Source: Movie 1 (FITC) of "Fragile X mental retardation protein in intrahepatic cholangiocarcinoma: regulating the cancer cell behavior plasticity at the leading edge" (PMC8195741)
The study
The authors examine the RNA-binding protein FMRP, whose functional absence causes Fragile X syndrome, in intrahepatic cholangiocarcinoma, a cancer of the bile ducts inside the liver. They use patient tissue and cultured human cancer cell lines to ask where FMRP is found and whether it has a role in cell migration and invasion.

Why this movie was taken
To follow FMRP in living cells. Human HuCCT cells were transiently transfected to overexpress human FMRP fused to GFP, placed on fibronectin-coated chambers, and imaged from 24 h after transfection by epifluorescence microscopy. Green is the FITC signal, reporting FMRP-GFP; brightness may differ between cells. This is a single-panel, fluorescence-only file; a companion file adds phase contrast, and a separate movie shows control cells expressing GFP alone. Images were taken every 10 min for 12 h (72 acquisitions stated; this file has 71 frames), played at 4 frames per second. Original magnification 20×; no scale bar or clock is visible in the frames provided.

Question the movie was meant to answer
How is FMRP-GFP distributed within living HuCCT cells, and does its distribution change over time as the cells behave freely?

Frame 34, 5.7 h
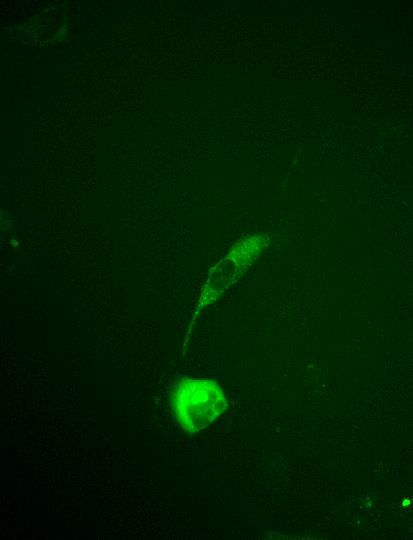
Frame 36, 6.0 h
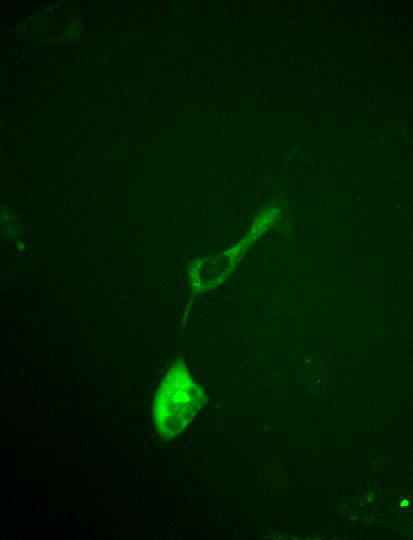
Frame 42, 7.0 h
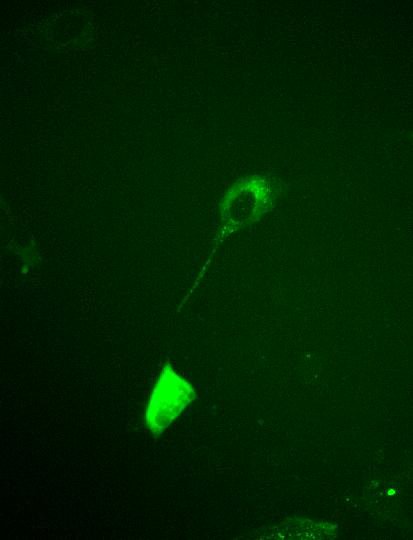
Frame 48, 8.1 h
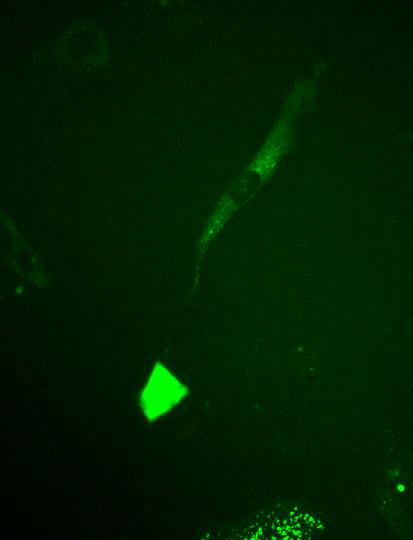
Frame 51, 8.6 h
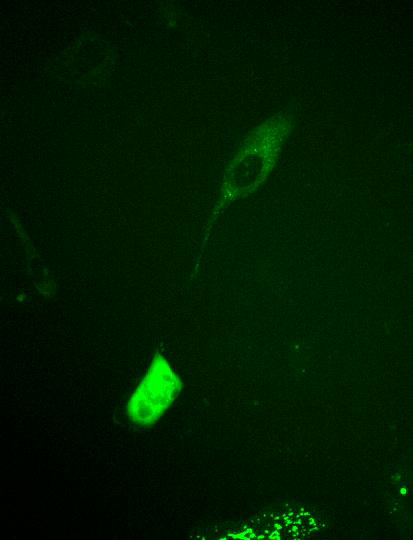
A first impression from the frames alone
One cell converts diffuse FMRP-GFP into many large granules within about an hour. At 7.0 h this cell has evenly labelled cytoplasm with small puncta. By 7.5 h puncta are prominent, and by 8.1-8.6 h large bright bodies stand on dimmed cytoplasm. The clump in the neighbouring labelled cell stays sharp, so a general focus change is unlikely. The other labelled cells do not switch at this time, so a shared medium or temperature shock is unlikely to be the whole cause. Inference: a cell-autonomous threshold was crossed, such as FMRP concentration, translation arrest or stress, with coarsening afterwards. FMRP is known to enter stress granules and RNA granules, but nothing here identifies these bodies.

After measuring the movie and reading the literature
One cell's FMRP-GFP front turns granular
In one cell at the edge of one movie, the smooth glow of a fluorescently tagged RNA-binding protein at the cell's front became separate bright bodies between two images ten minutes apart; excess FMRP is known to form such granules, but the cause was not tested here.

The deciding tests for cause cannot be run here: no granule marker, z-stack, photobleaching or whole-cell view exists. The one test that could be run, a mass balance, did not show simple conversion of diffuse protein into granules.

What is seen concerns one cell, 1 of 4 FMRP-GFP cells that could be followed, in 1 of 2 FMRP-GFP fields. It enters at the lower edge of Movie 1. Its front is smooth at frame 44 and granular at frame 45, ten minutes later. Granule signal in the tip nearly doubles in that step and is 3.5-fold by frame 48. Texture contrast rises from 0.22 to 0.52. Later the bodies are fewer per area and larger, which suggests coarsening, although new cytoplasm keeps entering.

Several measurements go against a clean diffuse-to-granule switch. Inner puncta were visible from about 6.5 h and brightened gradually. Puncta number changes little at the switch, 35 to 40. Tip signal rises 39%. Non-granular signal there falls 27% in sum, but only 5% per pixel by frame 48, because fewer pixels remain non-granular. In fixed front pixels there is no lasting fall.

The neighbour's clump, phase-contrast sharpness and absence of saturation argue against a general focus or display artefact. A local ruffle or advancing granular cytoplasm remains possible: the rim gradient argues against it, while edge width does not decide.

Movie 2 shows no abrupt switch in two cells, only a slow, noisy gain in one. The single GFP-only cell measured stays smooth for the frames tracked. The migrating cell in Movie 1 shows no step at the switch, but its texture had risen earlier, so a slow shared driver is not excluded.

Granule assembly favoured by overexpression is the best reading, at about one half. The nearest paper opened reports stress-granule-like bodies in more than half of cells expressing GFP-tagged fly FMRP, and recruitment within 15 minutes of arsenite (PMC3567066). True stress granules cannot be separated from these without markers. The threshold proposed by the first reader is untested.

The source paper reports FMRP granules moving in protrusions and diffuse GFP. Fig. 3c crops this cell out and Supp. Fig. 5b is static. What is left as new is one live example of apparently unprovoked granulation at a carcinoma cell's front: a modest case of a known behaviour.

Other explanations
1. Granular cytoplasm moving forward, thicker cytoplasm entering, or a local out-of-plane ruffle settling: 0.22. For: inner granules existed before f44, total signal rises, the diffuse fall is weak, the edge-width test is undecided. Against: texture registers 44->45 with 1-3 px shifts (inner r=0.62, front r=0.58), and the rim gradient is not that of a blurred f45.
2. Stress granules proper from light, transfection or crowding, with FMRP as passenger: 0.2. For: SG recruitment of FMRP within <=15 min of arsenite (PMC3567066); imaging stress can condense RNA-binding proteins in worm oocytes (PMC9434235). The migrating cell in Movie 1 also became more textured earlier (0.07-0.10 at f17-27, 0.12 at f29, 0.09 at f31, 0.11-0.14 at f33-45), so a shared slow driver is possible. Against: that cell shows no step at the switch (0.140, 0.136, 0.109 at f43, 45, 47), though its mask varies.
3. Lysosomes, autophagosomes or misfolded aggregates: 0.06. Later merged perinuclear masses fit; phase contrast shows no obvious matching vacuoles, at poor resolution.
4. Whole effect from display, global focus, saturation or codec: 0.02.

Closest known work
PMC3567066 (opened), nearest. Same: GFP-FMRP expression alone gives SG-like granules in >50% of transfected cells, stated as earlier documented in mammalian cells (refs 16, 31, not opened); live diffuse-to-granule recruitment within <=15 min after arsenite. Differs: fly protein and cells; in the passages read the unprovoked onset was not filmed. Left as new: one live example of an apparently unprovoked front conversion in a human carcinoma cell.
PMC8294762 (opened): mutant FUS drives FMRP condensates. PMC9434235 (opened): imaging stress condenses other proteins in worm oocytes. PMC10897489 (opened): live YFP-FXR1 entry into arsenite stress granules. PMC8903291, PMC10625159 (abstracts only): neuronal FMRP granules. PMC8195741 (source).

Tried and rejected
General defocus, stage jump and saturation at the switch (rejected). Edge-width focus test: non-discriminating. Fixed-pixel front ROI: did not show lasting diffuse depletion, reported against the reading. Clump readings at f46-48 in a check were wrong (crop began at y=495), redone in a check. Whole-cell totals not used as evidence because area grows from 1,429 to 2,762 px over f42-51. Movie 2 tracking noisy and saturated; Movie 3 tracking lost after f22. Bright clumps entering Movie 3 from about f45-50 look like saturated cells or fragments, and warn that bright bodies alone are not FMRP-specific. My earlier wording that diffuse signal 'falls 27%' as depletion is withdrawn: mean per pixel barely falls by f48.

